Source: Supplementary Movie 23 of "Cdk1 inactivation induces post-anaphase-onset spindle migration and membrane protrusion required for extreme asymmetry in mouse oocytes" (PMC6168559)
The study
The authors film live mouse oocytes, freed of surrounding cells, at high time resolution around anaphase of the first meiotic division. They ask how the spindle, the actin cytoskeleton and the cell-cycle kinase Cdk1 contribute to the very unequal division that makes a large oocyte and a small polar body.

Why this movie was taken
It is a drug test of the role of actin. Cytochalasin D (1 µM), which disrupts actin polymerisation, was added 6 h after germinal vesicle breakdown, a stage by which most spindles have moved to the cortex. One oocyte is shown in a single panel. Green is the spindle (SiR-Tubulin, maximum projection); grey is F-actin (the probe UtrCH-mCherry, single plane). Chromosomes are not labelled. Confocal stacks were taken every 5 min; the printed clock is hours:minutes relative to anaphase-onset, from -00:15 to 01:20. No scale bar is visible in the frames checked.

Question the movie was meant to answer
When actin polymerisation is disrupted, what happens to the spindle, the cytoplasmic F-actin signal and the shape of the oocyte surface around and after anaphase-onset?

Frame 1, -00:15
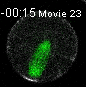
This mouse oocyte is in late metaphase I, fifteen minutes before it separates its homologous chromosomes, and its spindle is already placed for an off-centre division. SiR-Tubulin shows an intact, elongated bipolar spindle lying nearly perpendicular to the surface, with one pole just beneath the cortex and the other reaching toward the cell centre.

From other work, a cytoplasmic F-actin network and myosin-driven forces move the spindle outward during meiosis I, and chromatin signals through Ran to build an actin cap over it. At anaphase, falling Cdk1 activity allows the cortex to protrude and an actomyosin ring to pinch off a small polar body. Cytochalasin D blocks filament barbed ends; adding it after most spindles have migrated asks what actin still contributes once the spindle has arrived.

UtrCH reports a thin, patchy cortical F-actin layer, brightest in an arc over the nearby pole, and only a faint, grainy cytoplasmic signal. The arc is probably a cap that formed before treatment or resists this dose, so actin is disrupted rather than absent; without an untreated oocyte, the extent of loss cannot be judged. The surface is still round, with no bulge or furrow. Chromosomes are unlabelled, so their alignment is not visible.

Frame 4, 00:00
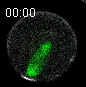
The oocyte has reached anaphase-onset, and its spindle is reorganising without yet lengthening. Over fifteen minutes SiR-Tubulin shows the spindle becoming slimmer, with a dimmer middle and signal more concentrated toward both ends, while the pole-to-pole distance barely changes. This fits the start of anaphase, when, in other work, APC/C activity destroys securin and cyclin B, separase releases the homologues and falling Cdk1 activity remodels microtubules. Here the chromosomes are unlabelled, so their separation is inferred from the clock. A small turn of the spindle could add to the slimming in projection.

The outer pole stays beneath the F-actin cap, so the spindle holds its off-centre position despite cytochalasin D. The cap persists as a bright, sharply bounded band flanked by F-actin-poor cortex, and the membrane over it keeps its shape, with no outward bulge or furrow. Cytoplasmic UtrCH remains faint and grainy, with no clear rise. Whether the cortex can protrude as Cdk1 falls is still untested.

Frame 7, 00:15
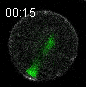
The anaphase spindle is now elongating, and it grows into the oocyte instead of outward. Over fifteen minutes the outer pole stays blunt beneath the cap while the inner pole moves deeper, lengthening the spindle by roughly a fifth. This is probably anaphase B, with motors sliding antiparallel microtubules apart as Cdk1 activity falls. SiR-Tubulin fades progressively in the middle until the two halves are almost separate, suggesting sparse midzone microtubules; the inner half also thins and dims, though tilt could contribute to its narrowing. Spindle elongation therefore continues under cytochalasin D.

The F-actin cap, still strong at ten minutes, narrows, dims and becomes patchy by fifteen. Probably its filaments turn over while the drug limits regrowth, although a small focal shift in this single plane could dim it too. The membrane over the outer pole neither bulges nor furrows, so spindle elongation has not pushed the cortex out so far. Cytoplasmic UtrCH shows no clear rise. In control oocytes this signal rises sharply within minutes of anaphase-onset and is thought to propel the spindle (PMC7341875), so its absence fits a spindle that lengthens without moving outward.

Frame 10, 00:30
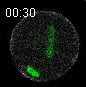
The oocyte has divided its spindle but not its cytoplasm. By twenty minutes the inner half has moved deeper, making the tip-to-tip span about a third longer than at anaphase-onset, and SiR-Tubulin shows no microtubule bridge between the halves. This supports the earlier suggestion of a sparse midzone. Each array probably surrounds a set of homologues, though the chromosomes are unlabelled.

Separation then stops. The outer array shortens from a wedge into a bright, compact bar lying parallel to the cortex, while the inner array swings onto a new axis and lengthens, mostly toward its partner. This growth is no longer anaphase B, since nothing visible links the halves; probably microtubules are being renucleated and bundled around the chromosomes, although tilt affects projected length.

The bright F-actin cap is lost: by twenty-five minutes the cortex over the outer array is hardly brighter than elsewhere, and only faint patches return by thirty. Probably its filaments disassemble faster than the drugged cortex replaces them, though a focal shift could contribute. The surface there is only slightly angular, standing about two micrometres proud if the oocyte is 75 µm wide, and no real protrusion or furrow develops. Cytoplasmic UtrCH shows no clear rise. Whether cytokinesis is blocked or merely late remains open.

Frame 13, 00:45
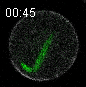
The two microtubule arrays are coming back together in the undivided cytoplasm. The inner array keeps turning toward its partner and moves as a body: its near end advances by about 19 µm, if the oocyte is 75 µm wide, while its tapering deep end withdraws by about 9 µm from the interior. It lengthens only by roughly a sixth, until the two arrays meet or nearly meet at an angle. Such joint movement of both ends suggests transport more than growth alone; probably motors or crosslinkers on microtubules reaching the outer array pull it in, with some polymerisation at the near end. With no furrow between them, nothing isolates the two arrays. Because SiR-Tubulin is a projection, the ends could still lie at different depths.

The outer array keeps its length but becomes slimmer and dimmer, consistent with microtubule loss or with tilt. It stays near the cortex, though not pressed against it.

UtrCH now shows a new kind of cortical band. In place of the compact cap, a weaker but more continuous F-actin layer spreads to both sides of the old site, to about twice the cap's original breadth. Some actin assembly or redistribution therefore seems to continue under the drug, though focus could contribute. This band drives no protrusion, and cytoplasmic F-actin shows no clear rise.

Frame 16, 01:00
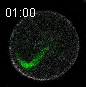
The two microtubule arrays have joined into one bent structure, so the oocyte is undoing the spatial separation made at anaphase. The inner array's near end first pushes past its partner toward the cortex, meeting it at a sharp junction by five minutes; within another five the junction blurs into a continuous band, brightest at the bend. Probably crosslinkers and motors such as dynein or kinesin-14 zip overlapping microtubules together. Overlap in the SiR-Tubulin projection could brighten the bend, but the smooth, lasting join favours real fusion, which earlier contact only suggested.

The inner arm then loses about a third of its projected length as its deep end retreats toward the junction, probably by depolymerisation or inward sliding, although tilt could contribute. The outer arm tapers and reaches further along the cortex, and the bend begins to shift the same way, away from the original polar-body site. Whether chromosomes follow is unseen.

The weak F-actin band keeps broadening to about a quarter of the circumference, partly on the side toward which the outer arm extends. Yet an hour after anaphase-onset the surface has neither bulged nor furrowed, making mere delay less likely than failed cytokinesis. Cytoplasmic UtrCH shows no clear rise.

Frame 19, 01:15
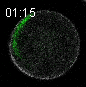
The joined microtubule structure is leaving the site where the polar body should have formed and running along the cortex to a neighbouring region. At five minutes a thin, faint SiR-Tubulin strand already reaches far ahead of the outer arm. By ten, the inner arm has swung in and the bend has opened into a curved band under the membrane. By fifteen, the trailing end has withdrawn from the old site and frays, while most of the signal has moved into the path of the strand, its tip partly hidden by the clock.

Patterns in the rest of the cortex turn by only a few degrees while the array's centre moves by about 75 degrees, so whole-oocyte rotation does not explain this. Microtubules probably extend ahead first and the bulk then slides along them, perhaps pulled by dynein, though growth ahead and loss behind could contribute. Loss of actin-dependent anchoring is a plausible cause.

The F-actin band keeps its rear edge at the old site while its front edge creeps after the array and reaches the cortex beneath the array's trailing part. In other oocytes chromatin signals drive cap assembly through Cdc42 (PMC3690527), so a moving chromatin signal could extend it, though chromosomes are unseen. The surface still neither bulges nor furrows, and cytoplasmic UtrCH shows no clear rise.

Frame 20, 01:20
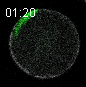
The joined microtubule array has now cleared the old polar-body site and is gathering into a shorter, denser band along the neighbouring cortex. In five minutes its frayed trailing end withdraws well clear of the old site, while its leading tip advances much less, so the array shortens by roughly a fifth. SiR-Tubulin brightens along the band as it shortens, which favours sliding and bundling over simple depolymerisation; new polymerisation or a turn in depth could contribute. Motors probably draw the trailing microtubules forward.

F-actin dims and gaps at the old site while the cortex just behind and under the trailing part of the array brightens. The cortical F-actin is thus shifting after the array, perhaps following a chromatin signal, but one single-plane frame cannot separate this from focus, and no compact cap like the original is visible.

The movie ends with one round, undivided oocyte, its faint angularity over the first site gone: under cytochalasin D the spindle elongated and split, but its halves rejoined and moved along the cortex. No protrusion, furrow or cytoplasmic F-actin rise appeared, which supports a need for dynamic actin in polar-body formation. Whether the chromosomes also reunited remains unseen.

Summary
This mouse oocyte prepared an off-centre first division, but under cytochalasin D it did not divide. At -00:15 its bipolar spindle lay nearly perpendicular to the surface, with one pole beneath a compact F-actin cap. After anaphase-onset (00:00) the spindle lengthened inward, probably by motor-driven microtubule sliding as Cdk1 activity fell, and its middle emptied. By 00:20 it was two separate arrays spanning a third more than at onset. The outer one compacted beside the cortex, while the inner one turned, grew and then moved bodily toward it. No furrow separated them: they met or nearly met by 00:45 and formed a continuous bent structure by 01:00. From 01:00 to 01:20 this structure left the intended polar-body site and ran along the cortex, ending as a dense curved band. The cap was nearly lost between 00:10 and 00:25, then replaced by a weaker, broader F-actin band whose front edge crept after the array. Microtubules therefore elongated and split the spindle despite the drug, but the cell neither protruded nor furrowed. Motors and crosslinkers probably drove the rejoining and movement; chromosome fate is unseen.

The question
The movie answers most of it. The spindle elongates and splits (by 00:20), then its halves rejoin (00:45 to 01:00) and travel along the cortex (to 01:20). Cytoplasmic UtrCH stays within about 5% of its mean from -00:15 to 01:20. In a dividing oocyte of the same study (Movie 21) it climbs by roughly 40% within 15 to 20 minutes of anaphase-onset, as is known for control oocytes, where it is thought to propel the spindle (PMC7341875). Cortical F-actin is weakened and rearranged but not abolished, so disruption is incomplete. The surface never develops more than a faint angle over the outer pole, gone by 01:20, whereas the oocyte in Movie 6, described without any drug, bulges by 00:05. This supports a need for dynamic actin in polar-body extrusion. With one cell, one F-actin plane and no before-drug frames, the movie cannot show how much actin was lost or that the drug alone caused these changes.

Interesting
1. The separated arrays rejoin (00:20 to 01:00). Cytokinesis may normally prevent microtubule motors from recombining the two halves. I am fairly confident of the fusion, less of its cause; SiR-Tubulin, a taxane derivative, might promote it. Test: image labelled chromosomes with EGFP-tubulin, and inhibit kinesin-14 or dynein.

2. The centre of the joined array moves about 100 degrees, over a quarter of the circumference, in 20 minutes. Assuming a typical 75 µm oocyte, that is about 3 µm/min, which seems fast for actin-driven migration. A thin strand reaches ahead first (01:05), and the bulk follows, which may reflect microtubule growth followed by dynein pulling, or cytoplasmic flow. Whole-cell rotation is too small to explain it. The movement is clear; its engine is a guess. Test: inhibit dynein, and track cytoplasmic particles and cortical marks.

3. The compact cap disappears around 00:25, yet a broader F-actin band forms under the drug, spans about a quarter of the circumference by 01:00, and extends after the array. Partial drug action with a spreading chromatin signal, or loss of whatever confines the cap, could explain it. Confidence is moderate, given the single plane. Test: photobleach the cap and band, vary drug dose, and image chromatin and F-actin in three dimensions.

